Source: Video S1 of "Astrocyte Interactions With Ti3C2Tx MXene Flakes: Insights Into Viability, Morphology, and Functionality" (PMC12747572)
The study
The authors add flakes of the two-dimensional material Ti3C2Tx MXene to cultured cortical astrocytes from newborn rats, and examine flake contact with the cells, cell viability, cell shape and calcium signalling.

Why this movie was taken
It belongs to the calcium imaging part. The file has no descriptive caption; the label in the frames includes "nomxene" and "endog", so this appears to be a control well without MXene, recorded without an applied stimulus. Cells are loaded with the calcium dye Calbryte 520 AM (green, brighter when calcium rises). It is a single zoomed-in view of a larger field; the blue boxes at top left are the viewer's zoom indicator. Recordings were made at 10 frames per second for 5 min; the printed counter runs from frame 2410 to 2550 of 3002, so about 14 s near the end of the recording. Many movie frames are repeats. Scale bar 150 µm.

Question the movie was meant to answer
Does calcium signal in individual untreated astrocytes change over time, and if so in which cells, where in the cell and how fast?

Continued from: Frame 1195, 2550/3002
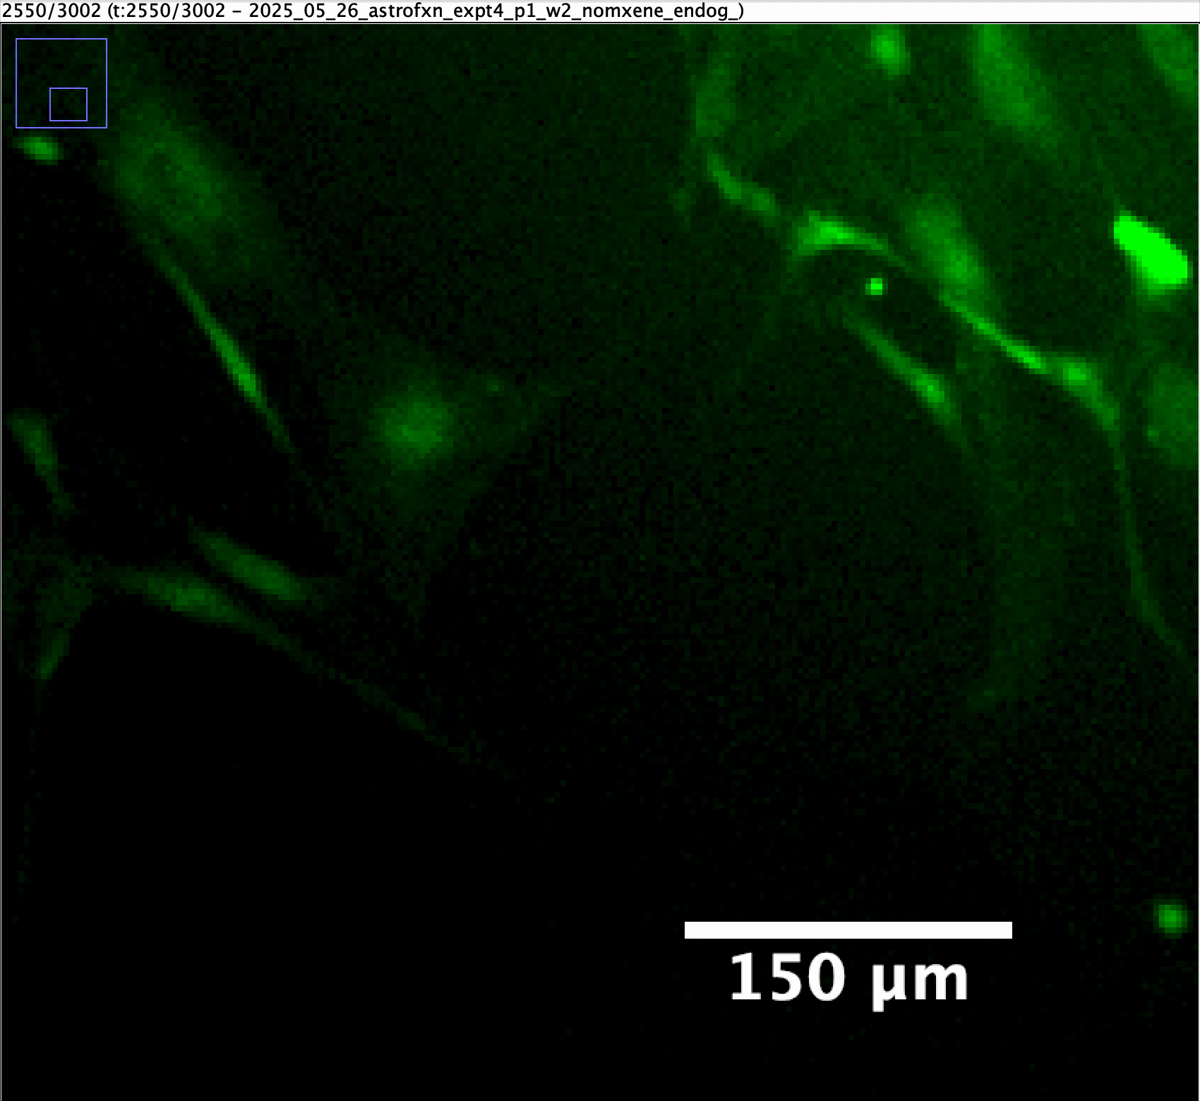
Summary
Cultured astrocytes signal through cytosolic calcium. In astrocytes generally, IP3 receptors release it from the endoplasmic reticulum, calcium promotes further release, and SERCA and plasma-membrane pumps clear it. Here one flat astrocyte, apparently untreated and unstimulated, produced a single transient. Taking clock 2410 as 0 s, its resting glow rose gently from about 0.5 s and then steeply, reaching the display limit at 1.5 s (2425). The rise then moved outward: cytoplasm 40–50 µm from the centre began to brighten at about 1.6–1.7 s and the tips, 70–80 µm out, at about 3 s, roughly 30 µm/s. The cell body peaked near 3 s and the tips near 5 s. The cell body fell below the display limit at about 7.2 s (2482) and was still slightly above its starting level at 14 s (2550). Signal above rest decayed with a time constant of about 3–4 s over the cell body and about 5 s toward the tips. Fast rise and slow recovery fit self-reinforcing release followed by pumping, but calcium entry could contribute and the source was not tested. Stationary cell position and steady brightness in most neighbours argue against movement, focus change or bleaching. No neighbour showed a matching transient, but the broad flat cell that one margin seems to touch brightened slowly by about 6% from about 5 s onward.

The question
Partly. Calcium signal clearly changes in one astrocyte: Calbryte 520 rises over the cell body (2410–2425), then spreads outward through the thin margins (2425–2460). The main rise takes about 1–2 s, while recovery takes more than 10 s and is incomplete at 2550 (compare 2410, 2469, 2505 and 2550). The touching broad flat cell shows a small, slow rise that is not a comparable event, and one process in the denser group fades slightly. Other visible cells stay steady, although saturation could hide changes in the very bright compact cell. Saturation also hides the true peak in the responding cell. Fourteen seconds from one zoomed region cannot give event frequency, the fraction of active cells, or any effect of MXene.

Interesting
The tiny central point at 2410 holds until 2417, then abruptly loses its contrast at 2418, before the steep rise, and is not distinct at 2550 although the surrounding cell body is then dimmer than the point was. The early glow grows within a few micrometres of it. A fixed dye-rich granule should have reappeared, so it may have been a local calcium release site that started the event, or an organelle that moved. Confidence is low. Examining unsaturated frames before 2410, with an endoplasmic reticulum label and IP3 receptor block, would test this.

The margins brighten later, peak later and clear more slowly the farther they lie from the cell body. The delay could reflect a regenerative wave or spreading IP3, and the persistence fewer pumps or continued entry. The outward order is well supported, the cause uncertain. Store depletion, IP3 uncaging and calcium-free medium could separate these.

The broad flat neighbour brightens slightly, beginning a few seconds after the transient, while the responding cell dims, so stray light cannot explain it. Weak gap-junction coupling or released ATP could raise its calcium a little without triggering a full response; an unrelated drift in that cell is also possible. The change is fairly certain, its link to the transient is not. Dye transfer, connexin-43 block, apyrase and repeated events would test it.

